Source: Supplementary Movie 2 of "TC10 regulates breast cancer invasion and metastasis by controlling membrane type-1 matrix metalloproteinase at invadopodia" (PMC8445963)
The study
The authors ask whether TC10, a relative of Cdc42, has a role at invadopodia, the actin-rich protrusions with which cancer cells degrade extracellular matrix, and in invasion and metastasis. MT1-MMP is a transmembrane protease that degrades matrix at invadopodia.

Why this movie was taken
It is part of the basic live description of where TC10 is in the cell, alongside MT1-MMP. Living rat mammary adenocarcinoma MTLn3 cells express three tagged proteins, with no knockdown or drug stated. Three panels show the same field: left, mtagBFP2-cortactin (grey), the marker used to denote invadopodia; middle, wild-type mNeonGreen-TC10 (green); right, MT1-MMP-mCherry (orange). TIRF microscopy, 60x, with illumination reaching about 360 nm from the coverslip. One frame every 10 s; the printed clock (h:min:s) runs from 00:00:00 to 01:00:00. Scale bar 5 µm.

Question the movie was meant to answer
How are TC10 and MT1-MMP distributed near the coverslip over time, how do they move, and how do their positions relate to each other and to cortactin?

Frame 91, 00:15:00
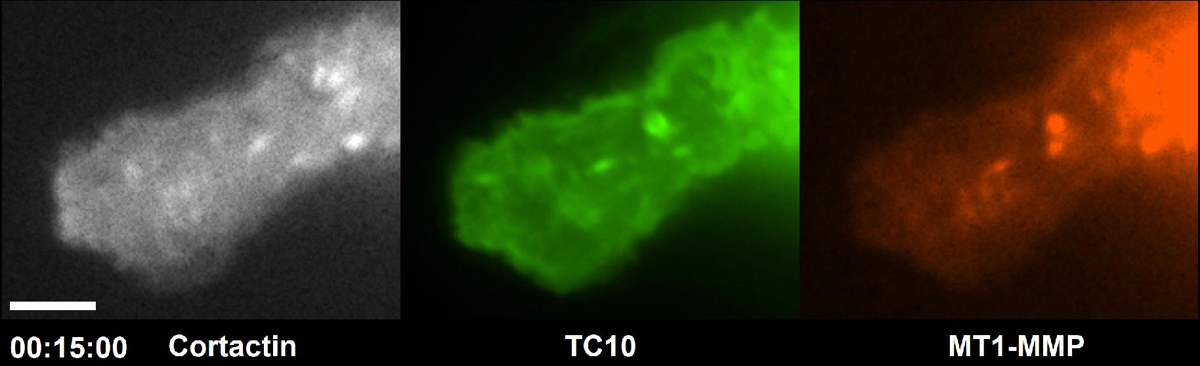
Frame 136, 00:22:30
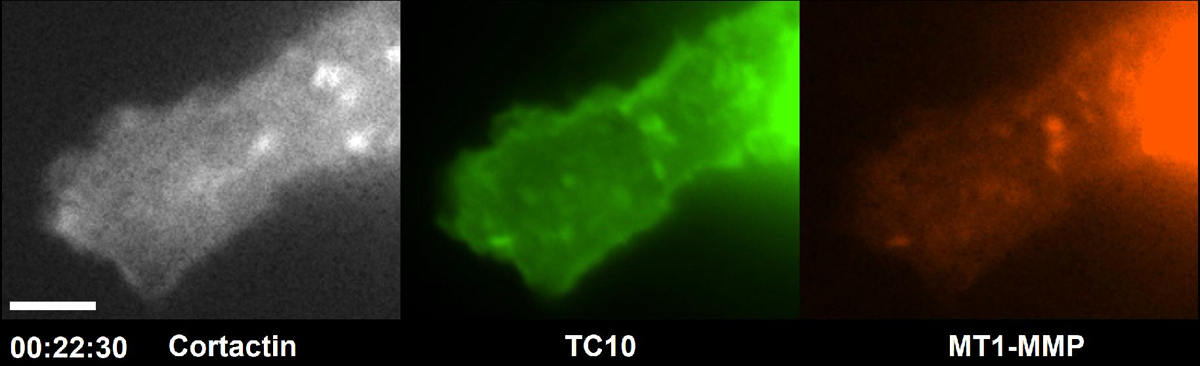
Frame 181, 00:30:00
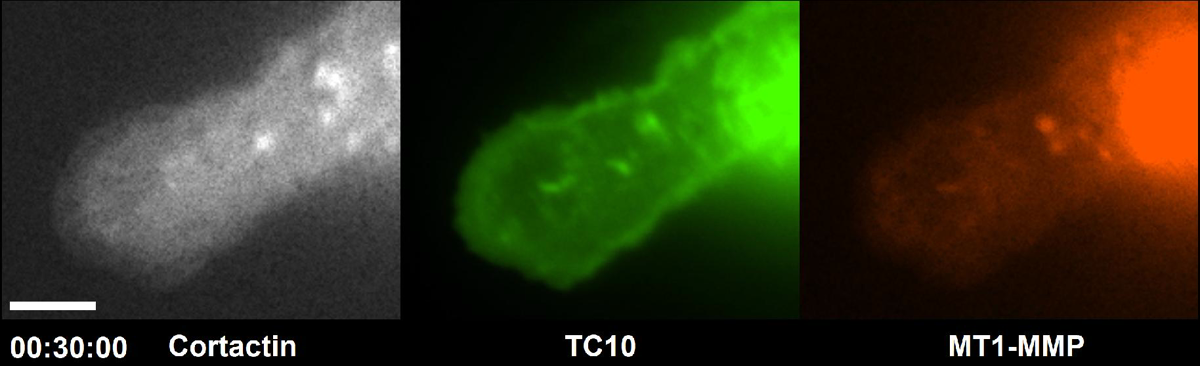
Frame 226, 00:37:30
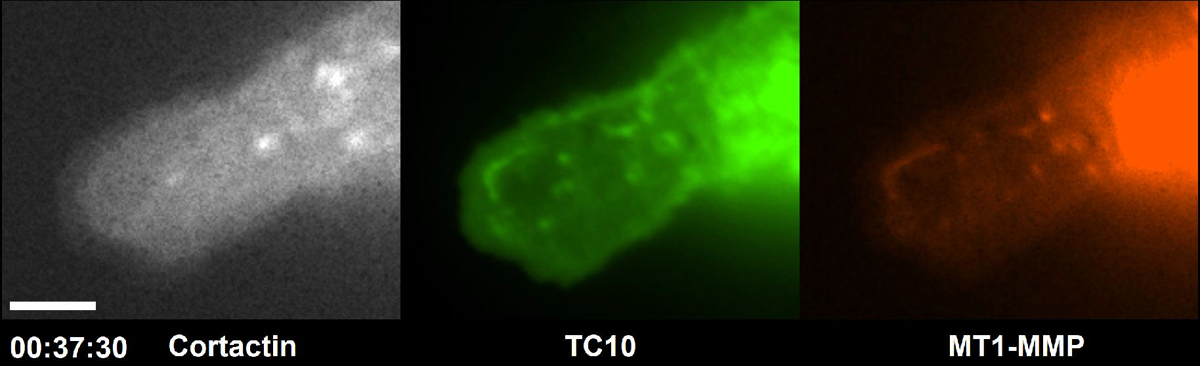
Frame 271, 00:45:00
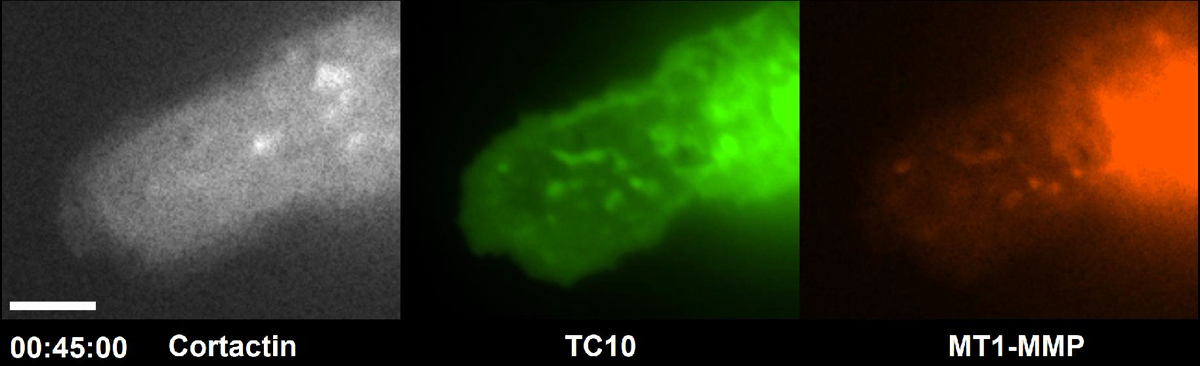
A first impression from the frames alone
Order of change at one invadopodium candidate: MT1-MMP fades, cortactin peaks, then TC10 gathers around it and stays. Seen: a bright MT1-MMP body on the punctum fades to a weak focus by about 25:00. Cortactin is strongest near 34:00. TC10 forms an arc at 32:29, a ring around a dimmer centre by 37:30, and a lasting cap afterwards. Established: invadopodia mature from actin cores to protease-bearing structures, so the simplest expectation is protease arriving after actin. Inference: here bright MT1-MMP precedes the actin peak, and TC10 accumulates late, around rather than on the core. TC10 may belong to a surrounding membrane domain that acts in a late phase such as recycling or turnover. One site, with possible dye loss in cortactin.

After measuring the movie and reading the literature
Late TC10 build-up beside one cortactin spot
At one of one measurable cortactin spots in this movie, TC10 builds up on one side after about 37 minutes, but the proposed order (protease fades, actin peaks, TC10 rings it) does not hold and appears in neither of two other movies.

What cannot be tested comes first: there is no matrix, membrane or fusion marker here, so neither turnover, recycling nor delivery can be shown. Everything about the main movie rests on one spot in one cell.

The claim is a three-step order at an invadopodium candidate: MT1-MMP fades, cortactin peaks, TC10 gathers round it and stays. The single changes are partly real; the order is not established. MT1-MMP sits on the spot at frame 1 and fades to a weak focus by 25-30 min. It is saturated at first, and the cell front dims almost in parallel, from 130 to about 46 units. Against a purely field-wide cause, the spot dims faster at 20-30 min, and in Movie 3 the spot dims while its surroundings brighten. Cortactin has a maximum near 33 min, but its contrast was as high at 4 min (1.65 versus about 1.63); normalised to local cell signal the later maximum is higher. As both proteins were bright when filming began, neither can be said to come first.

The late TC10 rise is the sound part. After four brief visits it stays high from 36.5 min and ranks at or above the 99th percentile of matched positions after 40 min. The described closed ring at 37:30 fails a sector test: only the upper-right side exceeds the core, and near-closed rings occur in 17 of 357 frames, none at that time. The lasting form is a cap, upward or to the upper right in 138 of 138 late frames. A TC10/MT1-MMP structure joins it near 47 min. The perinuclear mass draws nearer, which may contribute but does not explain the local contrast. TC10 and MT1-MMP fluctuate together at the spot (0.63), but random positions do so more strongly (0.76), so this says nothing special about the site.

Neither of two other movies repeats the order or the late rise: TC10 is 0.77 early and 0.73 late in Movie 3, and declines in the core in Movie 1. Their cortactin cores are saturated, so this test is limited.

The paper circles this spot in Fig. 1f, and its text reports TC10 moving between core and surroundings and vesicles merging at invadopodia; Figs 3 and 4 show core and side patterns. What is left is a slow one-sided TC10 rise at one spot. I read it as ordinary membrane traffic beside a long-lived cortactin spot, at about 0.6; a distinct late TC10 state is possible but unlikely.

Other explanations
1. MT1-MMP fading is field-wide (bleaching, height change or display scaling): front signal falls in parallel. Against: the spot falls faster at 20-30 min, and in Movie 3 the spot falls 0.82 to 0.68 while its surround rises 0.37 to 0.46 (palette units), so a local part is likely. Major contributor 0.5. 
2. Perinuclear mass entering the TIRF field makes the TC10 rise: contributor 0.4, sole cause 0.15. 
3. The first reader's order, MT1-MMP then actin then TC10: for, the appearance after 15 min and the normalised cortactin rise; against, equal cortactin contrast at 4 min, earlier TC10 visits, 0 of 2 movies. 0.05. 
4. Membrane fold, or membrane around the dark hole at lower right: no membrane marker, untestable; contributor 0.25. 
5. Registration error: TC10/MT1-MMP shift under 1 px against a cap 7-12 px off the core; cortactin registration untestable by edges (sd 3-4 px). 0.05.

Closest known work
Nearest: PMC8445963 (opened), the source: same spot, TC10 at core and side, vesicle merging. What is left: only the slow late one-sided TC10 rise at 1 spot, uncommented there. 
PMC3817099 (opened): TC10 vesicles fuse with plasma membrane in neuronal cells; no invadopodia. 
PMC3667784 (opened): MT1-MMP turnover at invadopodia, time constants 259 s and 26 s; no TC10. 
PMC6814785 (opened): MT1-MMP needed for Tks5/actin assembly on collagen, so protease upstream of actin is already proposed; other matrix and cells.

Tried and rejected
Zero-lag TC10/MT1-MMP correlation as evidence for delivery at the spot: withdrawn, random positions score higher. Ring at 37:30: my first report accepted a brief ring by eye; the sector test rejects it. Other cortactin puncta (3 tried) lie in or near the saturated perinuclear area. Cortactin with TC10 (r=-0.07) and with MT1-MMP (r=-0.14): no coupling. Duplicate frames: none. Movies 1 and 3 were read through a hand-made palette, so only coarse trends count.

